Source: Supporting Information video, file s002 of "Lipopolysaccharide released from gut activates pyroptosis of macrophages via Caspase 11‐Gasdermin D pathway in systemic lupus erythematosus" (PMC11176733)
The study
The authors examine whether pyroptosis, a form of programmed cell death, is involved in systemic lupus erythematosus, using patient samples, lupus-prone MRL/lpr mice, healthy C57BL/6 mice and cultured mouse macrophage lines.

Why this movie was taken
It belongs to a time-lapse set of J774A.1 cells (mouse macrophage line) cultured in medium with 20% PBS, 20% serum from C57BL/6 mice, or 20% serum from MRL/lpr mice. Neither the file nor its caption names the condition; MRL/lpr serum is most likely, but this is not certain. It is a single grey transmitted-light view from a DeltaVision Elite system, with no fluorescent marker apparent. A clock is printed at the bottom left, running from about 0 to 7 h 18 min; distinct images are about 3 min apart (worked out from the clock and frame count), and many frames are repeats. Scale bar 25 µm.

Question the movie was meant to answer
Do the cells change in shape, surface or general condition during culture in this medium, and if so how, when and in how many cells?

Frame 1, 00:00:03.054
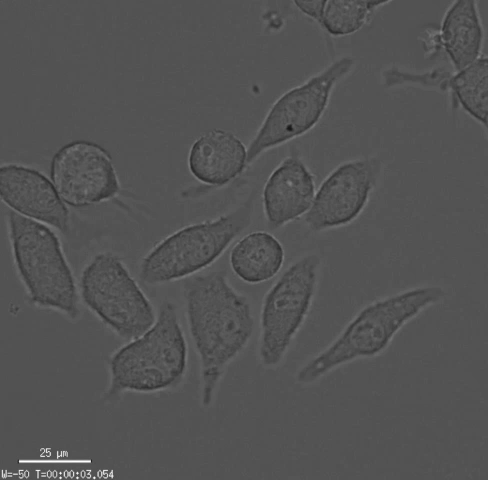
These are J774A.1 cells, mouse macrophages that grip the dish through integrin adhesions, change shape with their actin cortex, and sample their surroundings by ruffling, pinocytosis and phagocytosis. Macrophages also carry the machinery for pyroptosis: in other work, inflammatory signals activate caspases that cleave a gasdermin, whose fragments form pores in the plasma membrane, so that ions and water enter, the cell balloons and its contents leak out. The experiment asks whether the added medium pushes cells toward such a state. The recording does not say whether these cells received PBS, healthy-mouse serum or lupus-mouse serum. Without a dye or reporter, the only readout is refractive contrast, which shows outline, surface and cytoplasmic density but not pore formation itself.

At the start the population looks alive and intact. Most of the roughly eighteen cells, several of them cut off by the edge of the view, are attached and spread as spindles or ovals, with tapering ends, continuous edges and granular cytoplasm, and nuclei with nucleoli can be made out in several. Three cells near the middle and left are rounder; one trails thin fibres on the substrate, probably retraction fibres left as it pulled in, and rounding could equally mean weak attachment or approaching mitosis. One cell at the upper right edge bears an irregular, ruffled or blebbed patch. No cell is ballooned or emptied.

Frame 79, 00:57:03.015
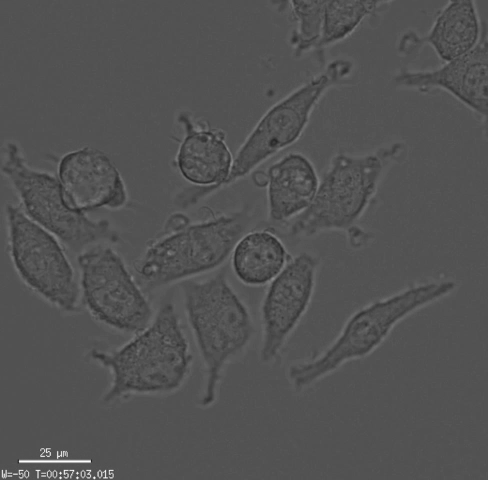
The macrophages become more active at their surfaces without losing integrity, probably as actin remodelling drives ruffling and spreading. Their edges are still fairly smooth at 9 minutes; by 18 minutes several cells carry small folds and knobs, which then change shape or disappear and reappear elsewhere. The central oval cell repeatedly forms rounded, loop-like projections and now holds small round bodies at one end, possibly macropinosomes from gulped medium. Its neighbour beyond the small round cell spreads from a smooth oval into an angular shape with new processes, and the left-edge cell spreads beneath the rounded one.

Ruffles and blebs are hard to separate without an actin or membrane marker, but folding loops and continued spreading favour ruffling in most cells. The upper round cell's knobs could be blebs. All three rounded cells remain undivided, which slightly weakens the mitosis reading. Cell bodies stay dense and granular, with no lytic ballooning, and serum stimulation alone could explain this activity.

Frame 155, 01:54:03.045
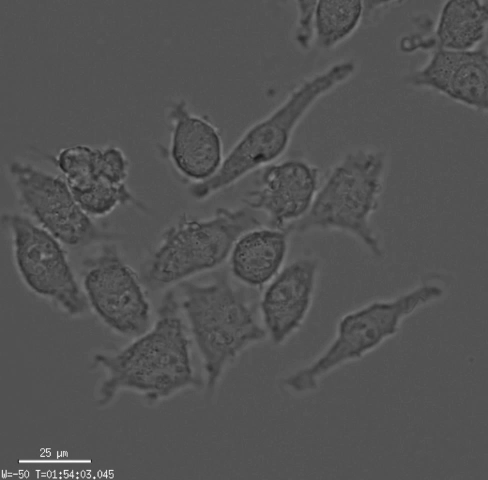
One rounded macrophage, the left one with retraction fibres, abruptly reorganises its cortex, while its neighbours keep remodelling and stay intact. It has shown no nuclear outline while rounded, and at 1 h 36 min it is still a single body, although small blisters crowd one end. A notch appears on its free side at 1 h 42 min, deepens to a cleft by 1 h 45 min, and the cell is a cluster of several lobes by 1 h 54 min. Actomyosin contraction probably drives so fast a change. It could be apoptotic blebbing and fragmentation, or cytokinesis with vigorous cortical blebbing, perhaps into more than two parts; the missing nuclear outline leans toward mitosis. The lobes' fate should help decide, by respreading or shrinking. The lobes stay dense and well bounded, unlike one swollen, emptied pyroptotic cell.

The other two rounded cells become oval without dividing, which fits a shift in adhesion or spreading better than mitosis. The central oval cell swaps its large loops for fine surface ridges, and the lower-middle cell broadens, so ruffling and spreading continue. The conspicuous change affects only one cell in the field.

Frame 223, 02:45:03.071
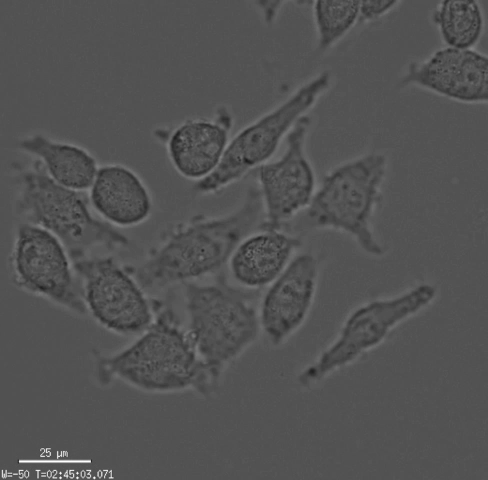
The left rounded macrophage was most likely dividing, not fragmenting: its lobes smooth out and resolve into two dense, bounded bodies that stay in contact. Three lobes remain at 2 h 03 min and 2 h 12 min. The two on one side then merge, their shared cleft shallowing by 2 h 18 min and gone by 2 h 27 min. This is probably three-way cytokinesis in which one furrow regressed, which would leave the larger product with extra nuclear material, though its nuclei cannot be resolved. The smaller product already extends a tapered process, so it is re-adhering; the larger stays a smooth, dense oval. Neither shrinks nor empties, which weakens the earlier apoptosis reading. Because the two still touch at a narrow point, the view cannot show whether they are separate cells.

The upper oval macrophage rounds up by 2 h 12 min and keeps small surface knobs, so it may be approaching mitosis or simply losing adhesion. The formerly ruffled cell above the small round one draws out into a wedge, and the cell beneath the daughters flattens, showing continued active spreading. No lytic ballooning is visible.

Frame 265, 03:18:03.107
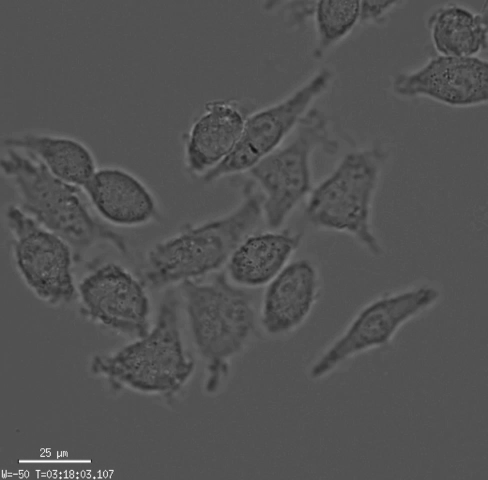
The macrophages keep remodelling their adhesions and cortex, and none shows lytic swelling or emptying. The two division products stay dense and sharply bounded 80 minutes after the lobes appeared, which further supports division over apoptosis. The smaller lengthens its anchoring process, and the larger becomes pointed away from its sister, so it too is probably starting to re-adhere. A narrow neck between them could be a persisting cytokinetic bridge or just close contact.

The upper rounded cell turns oval by 2 h 54 min and shifts along its spindle-shaped neighbour with a folded cap, without dividing; migration now fits better than mitosis. The left-edge oval cell withdraws its trailing end by 3 h and later extends a process on the opposite side, suggesting reversed polarity. It and the oval cell beside it become rough-edged, probably by ruffling, though blebbing is possible. The wedge-shaped cell flattens into a thin lamella, and the bottom cell pulls away from its neighbour. The dark body that the central spindle cell has held beside its nucleus since the start is now a narrow slit; it may be an internalised particle or vacuole, and its long persistence favours a particle.

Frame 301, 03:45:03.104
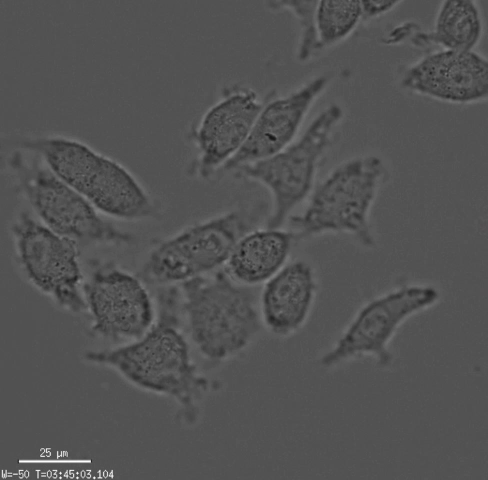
The dividing macrophage fails to separate: its two products rejoin into one elongated cell. The narrow neck between them is still present at 3 h 18 min and opens wide by 3 h 24 min, the waist grows shallower through 3 h 39 min, and by 3 h 45 min one smooth outline encloses continuous-looking granular cytoplasm. The neck was therefore probably an open cytoplasmic bridge, and the second furrow has now regressed like the first. A loss of actomyosin tension or failed abscission would leave a multinucleate cell, though its nuclei cannot be resolved; in a mammary epithelial line, failed cytokinesis during or after three-way mitosis yields polyploid cells (PMC13325660). Fusion after separation or tight overlap is less likely. The cell remains dense, so this is not lysis, and one case cannot be attributed to the medium.

Elsewhere, adhesion remodelling continues. The round cell at the upper right extends a folded process between 3 h 39 min and 3 h 45 min, the flat lower-middle cell withdraws its tail, and the lower-right spindle grows a side process. The two rough-edged ovals keep changing their surface folds while staying intact, favouring ruffling.

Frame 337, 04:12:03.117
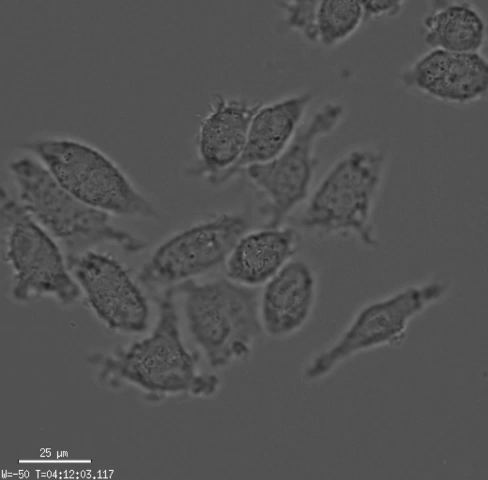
The macrophage that failed to divide now re-adheres as one cell. Its outline stays continuous while both ends taper, and by 4 h 12 min a thin skirt spreads from the end nearest the central cells. No waist returns, which supports furrow regression, and probably a multinucleate cell, over two overlapping daughters.

Protrusions elsewhere extend and collapse within minutes, as expected of actin assembly and actomyosin retraction. The central spindle draws in its long far process between 3 h 48 min and 4 h 03 min and becomes a short, plump body beside the upper oval cell, so it is giving up adhesion at that end. The upper-right round cell reels in its folded process, leaving a lump by 4 h 03 min and a surface patch by 4 h 12 min. The upper oval cell lengthens behind a folded cap until 4 h 06 min, then shortens abruptly, leaving fine spikes that may be retraction fibres or filopodia. The lower-right spindle loses its side process and becomes bipolar. The flat lower-middle cell shows a ring-like body at 4 h 03 min to 4 h 06 min, possibly a circular ruffle or macropinosome.

The rough left oval becomes compact and smoother after a folded, looped edge at 4 h 06 min, so ruffling fits better than progressive blebbing. No cell balloons or empties.

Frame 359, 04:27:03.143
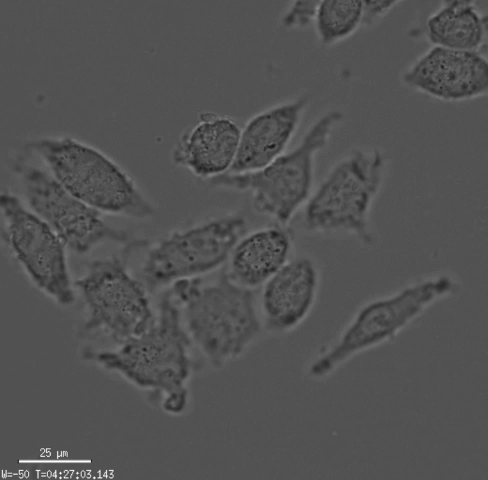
The rough left oval macrophage switches from compact to spread, most likely as actin pushes out a lamella and new adhesions hold it. It draws out a short point toward the flat cell above at 4 h 18 min, blunts it, and by 4 h 27 min is broad and ragged-edged. Its paler body fits thinning better than leakage, because its granules remain and it has not ballooned, though a focus shift could contribute.

Its left-edge neighbour does the opposite: it withdraws its folded end, briefly leaving a thin process, and becomes a slim spindle, as actomyosin retraction would produce. The upper oval cell trades spikes for loops and knobs and rounds up by 4 h 27 min; ruffling, blebbing or lost adhesion are all possible. The bottom cell narrows one tail to a ring-tipped knob, perhaps a folded ruffle or macropinosome, while the flat lower-middle cell's earlier ring has gone.

The failed-division cell remains single, and no cell visibly lyses.

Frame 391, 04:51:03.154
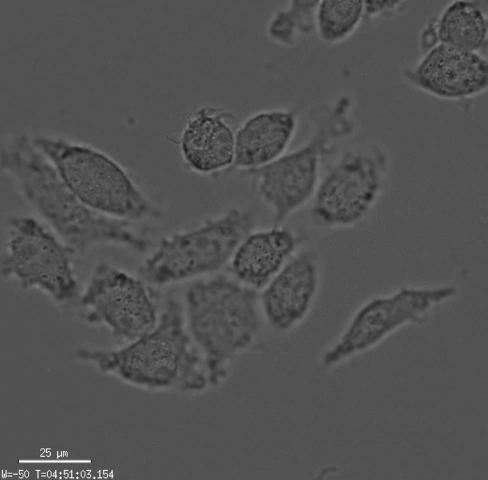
Most macrophages keep trading spread for compact shapes, with protrusion and retraction running out of step between neighbours, so this looks like cell-by-cell adhesion turnover rather than a shared death response. The rough left oval pushes a thin lamella away from the group by 4 h 42 min, then pulls it in and is compact by 4 h 51 min; its return to a darker body supports thinning over leakage as the cause of its earlier paleness. Its left-edge neighbour broadens from a spindle, and the flat cell beneath the failed-division cell stretches into a long, thin sheet.

The central spindle loses its last pointed end and is an oval of about 21 by 15 µm by 4 h 51 min, continuing its retreat from the substrate. The angular cell right of the wedge-shaped one rounds into a dense oval, mostly after 4 h 48 min, probably by actomyosin retraction. The upper round cell replaces knobs with hair-like filaments, perhaps filopodia or retraction fibres. The upper-right cell's short process becomes rounded lobes by 4 h 48 min, which could be folded ruffles or blebs. The bottom cell absorbs its ring-tipped tail. No lytic ballooning appears.

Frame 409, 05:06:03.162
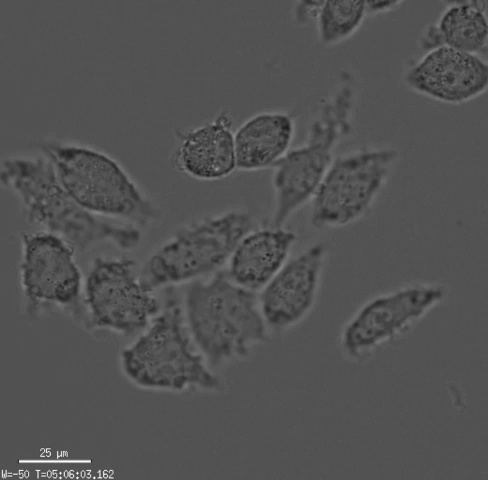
Several macrophages pull in their trailing ends at about the same time, probably as adhesions release and actomyosin contracts, while others extend again. The bottom cell loses its long tail between 4 h 57 min and 5 h, leaving a smooth rounded rear. The left-edge cell draws in its process more slowly, and by 5 h 06 min it is compact, with a dark lump where the process joined. The rough left oval blurs and spreads until about 4 h 57 min, then contracts and raises a folded lobe that is gone three minutes later, which again favours ruffling. The lower-right spindle shortens and thickens, gaining a ragged fringe on one side.

The cell right of the wedge reverses its recent rounding and becomes angular, so that rounding was not a step toward death. The wedge cell lengthens its knobbly process, and the oval below the small round cell grows a point. The central oval shows a ring-like body, possibly a macropinosome.

Granules and boundaries persist, with no lytic ballooning.

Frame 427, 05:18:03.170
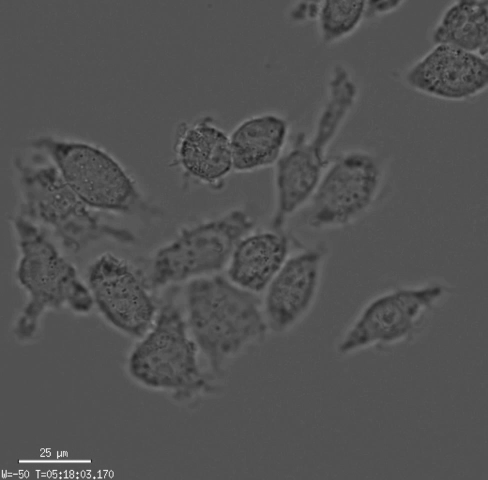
The left-edge macrophage abandons its compact shape and becomes multipolar, probably as actin-driven protrusions find new adhesions while actomyosin holds the rest of the cortex in. A tail away from the flat cell appears by 5 h 12 min and gains a knobbed tip by 5 h 15 min; by 5 h 18 min the cell also has a process toward that flat cell and a blunt lobe beside the rough left oval. Its paler centre keeps its granules, so thinning again explains it better than leakage.

The rough oval contracts into a smooth-sided, dense body with folds only at one end, while the flat cell draws in its far edge. The wedge cell's knobbly process becomes a narrow, continuous strand, perhaps under tension, and its right-hand neighbour rounds again but keeps a thin skirt. The lower-right spindle re-extends both ends. The central oval's ring-like body disappears, so it was transient. The upper round cell spreads its filaments around more of its edge.

No cell balloons or empties.

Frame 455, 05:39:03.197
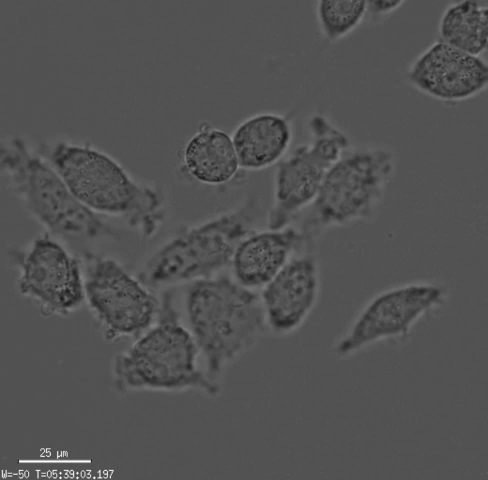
The left-edge macrophage gives up its multipolar form, probably because its new adhesions failed to hold against actomyosin tension. It loses most of its lower tail by 5 h 27 min, is compact by 5 h 33 min and stays so, with small surface knobs. The wedge cell also reels in its long strand: the far end shortens first, then buckles and folds into lobes beside the body by 5 h 39 min.

Other macrophages advance meanwhile. The failed-division cell replaces a tapered tip with a ruffled lamella after 5 h 33 min, so its cortex remains motile. The bottom cell spreads a skirt away from the group, the flat cell elongates, and the rough oval and the wedge's right-hand neighbour become ragged-edged.

The upper round cell sheds or resorbs most of its filaments, leaving a smoother sphere with a few bubble-like bumps. These could be blebs, but the body has not swollen or paled. Again, no cell visibly lyses.

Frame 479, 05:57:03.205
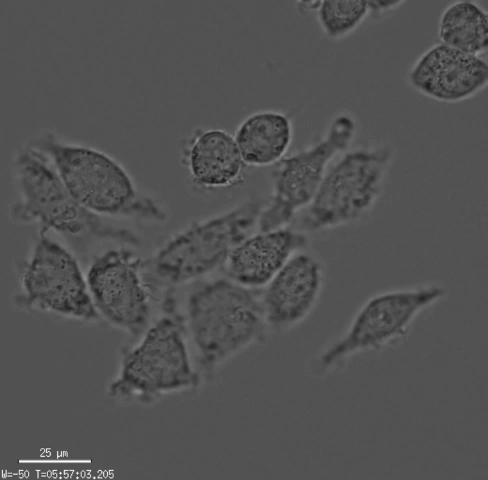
Several macrophages switch which end is active, probably as actin assembly moves to a new side of the cortex while adhesions behind it release. The rough left oval loses the folds at its end near the bottom cell and, from about 5 h 45 min, raises a crown of them at the opposite end; by 5 h 57 min it is shorter and denser, with fine fringes along one side. The wedge cell re-extends the process it had reeled in, which tapers by 5 h 51 min and then gains a rounded, ring-like tip, perhaps a folded ruffle or macropinosome.

The former central spindle keeps rounding, from an oval to a nearly round body of about 19 by 16 to 17 µm by 5 h 48 min, and a thin, straight fibre still runs along the line of its old process. That is probably a retraction fibre, so it is losing adhesion rather than swelling. The left-edge cell spreads from compact to angular. The failed-division cell folds its ruffled lamella back into a narrow tip by 5 h 48 min. The flat cell pulls in its far end after 5 h 51 min and shows a coiled body, possibly a ruffle.

The upper round cell's bumps give way to fine projections without swelling, weakening a progressive-blebbing reading. Every body keeps its granules and boundary; none visibly lyses.

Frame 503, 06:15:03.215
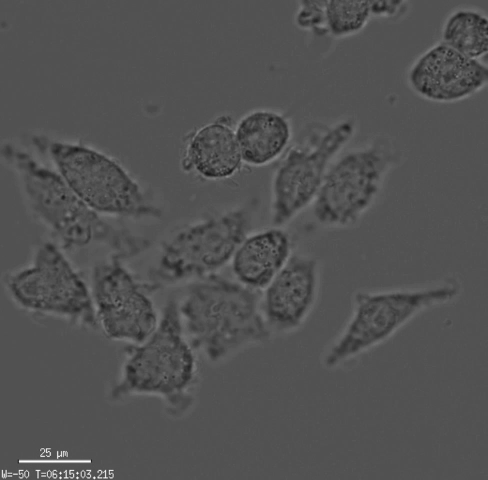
The macrophages again relocate their active edges, probably because actin assembly weakens at one side of the cortex while adhesions form at another. The rough left oval loses its crown of folds by 6 h 09 min, narrows at that end, and by 6 h 15 min pushes a smooth, rounded front against the bottom cell. The left-edge cell gathers dark folds beside that oval at 6 h 06 min to 6 h 09 min, then spreads a broad lobe the opposite way.

The wedge cell withdraws its wide base and becomes a pointed spindle. Its ring-like tip flattens into the tapering process by 6 h 03 min, but a knob with a pale centre re-forms there at 6 h 09 min and is gone again by 6 h 15 min. Such coming and going at a protruding end favours a folding ruffle over a stored vesicle. The flat cell stretches a long process away from the group. The lower cell of the upper-right pair has lost its last pointed end and is now a rounded oval.

The upper round cell swaps fine projections for looped veils, then knobs. The cell at the top edge builds clustered lobes, which could be blebs or folded ruffles. Both bodies remain dense, and no cell visibly balloons or empties.

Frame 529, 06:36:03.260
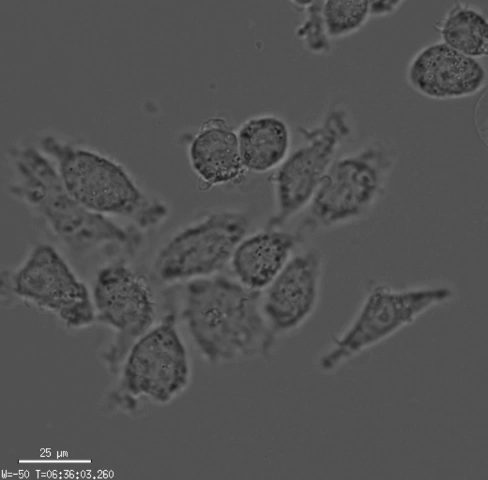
A thin, rounded membrane-like outline enters at the right edge by 6 h 24 min, below the paired upper-right macrophages, and is still there at 6 h 36 min. Its pale interior has few granules, and about 17 µm of its arc is in view, so it is most likely a swollen membrane balloon from a lytic cell. In a companion recording from this set, macrophages that turn pale and show a sharply outlined nucleus push out balloons with just this thin, smooth edge. Most of it and its source lie out of view, so a detached vesicle or non-cellular bubble remains possible. This is the first sign of ballooning, not proof of it.

The macrophages fully in view remain dense and granular. The top-edge cell draws its clustered lobes into a long process by 6 h 24 min, then partly retracts it, favouring folded ruffles over death-related blebs. The wedge cell's pointed end becomes branched and folded, and the bottom cell pulls in its broad base. The rough oval becomes compact and spiky, with a faint skirt toward the bottom cell. The upper round cell now bears clear, bubble-like loops at both ends, so blebbing returns as a possibility there, though its body has not swollen.

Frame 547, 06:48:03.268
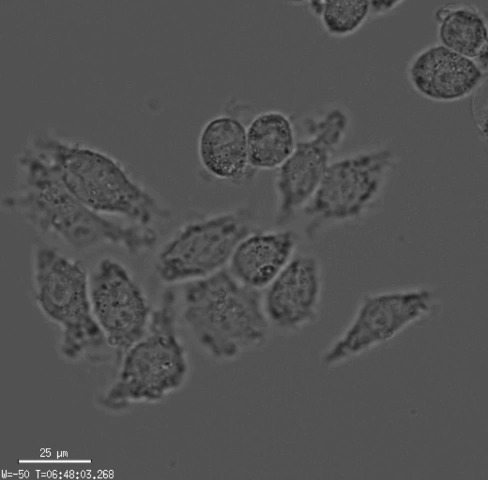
The upper round macrophage takes back its bubble-like loops and becomes a smooth, dense oval, so they were reversible ruffles or blebs rather than progressive membrane failure. The loops shrink by 6 h 39 min and the upper edge is smooth by 6 h 42 min, with only faint veils left by 6 h 48 min. Its upper-right counterpart does the reverse, replacing fine spikes with a rounded loop.

The thin outline at the right edge persists and now encloses a small dark, granular patch at its margin. This favours a swollen, depleted cell or membrane sac over a non-cellular bubble, but its source is still unseen.

Elsewhere, adhesions keep turning over. The left-edge cell withdraws its outer process by 6 h 42 min, revealing an intact nucleus and nucleolus, then pushes a knobbed lobe past the rough oval, which loses its spikes and elongates. The bottom cell spreads again. In the small central round cell, the dark granules gathered at one pole since 6 h 36 min enclose a bright centre by 6 h 48 min, possibly a macropinosome or vacuole. No cell fully in view lyses.

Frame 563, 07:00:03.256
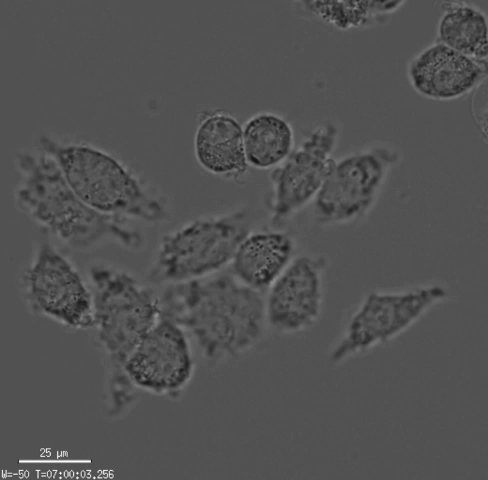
Neighbouring macrophages swap compact and spread states, probably as actomyosin retraction dominates in some while actin-driven spreading dominates in others. The left-edge cell runs its process along the rough oval at 6 h 51 min, folds it back by 6 h 57 min, and is a dense, compact oval by 7 h. The rough oval raises veils along that contact at 6 h 51 min, then flattens from 6 h 54 min into a pale, granular sheet. A process beside the bottom cell now seems continuous with this sheet, although it could be the bottom cell's remaining tail. The bottom cell withdraws its upper process and rounds up.

The top-edge cell changes faster: its smooth margin becomes densely knobbed between 6 h 51 min and 6 h 54 min and stays so. Cortical blebbing, including death-related blebbing, or intense ruffling could do this, and most of the cell is hidden. The small central round cell loses its single bright-centred body by 6 h 54 min but keeps a shifting cluster of dark and bright bodies at the same pole at 7 h, so the compartment has rearranged rather than cleared. The pale outline at the right edge persists without resolving its origin; no cell fully in view balloons or empties.

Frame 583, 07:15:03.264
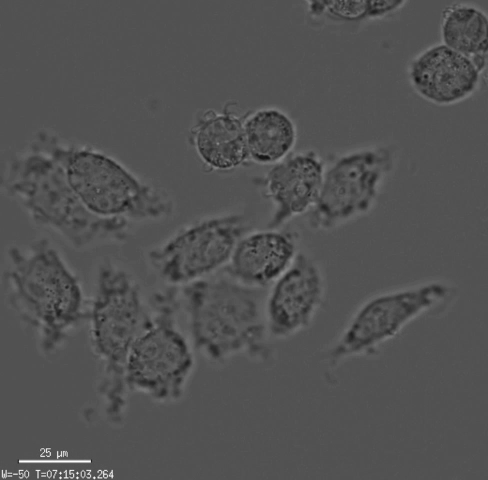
The pale outline at the right edge collapses: its smooth arc, present at 7 h, is gone at 7 h 03 min, and a small granular, dark-rimmed remnant lies nearer the upper-right pair until 7 h 12 min before leaving view. Abrupt loss of a thin balloon with granular residue fits rupture of a membrane sac from a lytic cell, although drift out of view could look similar and the source was never seen.

The macrophages in view keep turning over cortex and adhesions, and the left-edge cell completes another reversible shape cycle. It detaches from the rough oval and rounds up by 7 h 03 min, grows short spikes by 7 h 06 min, then spreads from 7 h 09 min into a ragged sheet that re-contacts its neighbour through a thin process, probably as actin-driven protrusion overcomes actomyosin tension. The rough oval narrows, keeping a tail beside the bottom cell, which becomes knobbly and re-extends its upper process. The wedge cell reels in its far process and is compact with one short tail by 7 h 15 min.

The upper round cell sends out looped filaments without swelling. The top-edge cell's visible margin smooths between 7 h 12 min and 7 h 15 min, favouring reversible ruffling or blebbing, although it also shifts further out of view. No macrophage fully in view balloons or empties.

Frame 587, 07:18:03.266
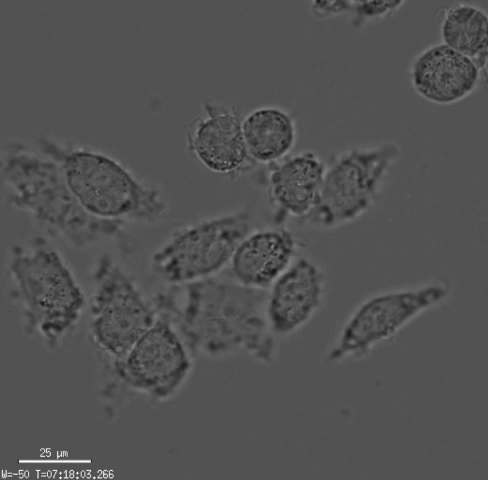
The macrophages end the recording still remodelling their adhesions and cortex, with their bodies intact. The left-edge cell breaks its brief contact with the rough oval and gathers its lower tail into a dark, folded end, probably through adhesion release and actomyosin retraction. The rough oval broadens as its tail beside the bottom cell fades, while the bottom cell loses its knobs and becomes smoother and angular. The wedge cell pulls in its short tail, but its right-hand neighbour extends a point and raises a sinuous surface ridge, probably a ruffle.

The flat lower-middle cell becomes paler and more ragged; thinning fits better than leakage because it stays flat and keeps granules, though focus may contribute. The top-edge cell turns lumpy again, so its smoothing was temporary.

Over about seven hours, shape and surface changes affect most cells, but none fully in view visibly lyses. In other macrophages, movement stops when gasdermin pores make the membrane leaky, and swelling follows (PMC5682879), so continued ruffling argues against that stage in the motile cells. Without a death marker, slight or repaired pores cannot be excluded, and this activity cannot be attributed to lupus serum.

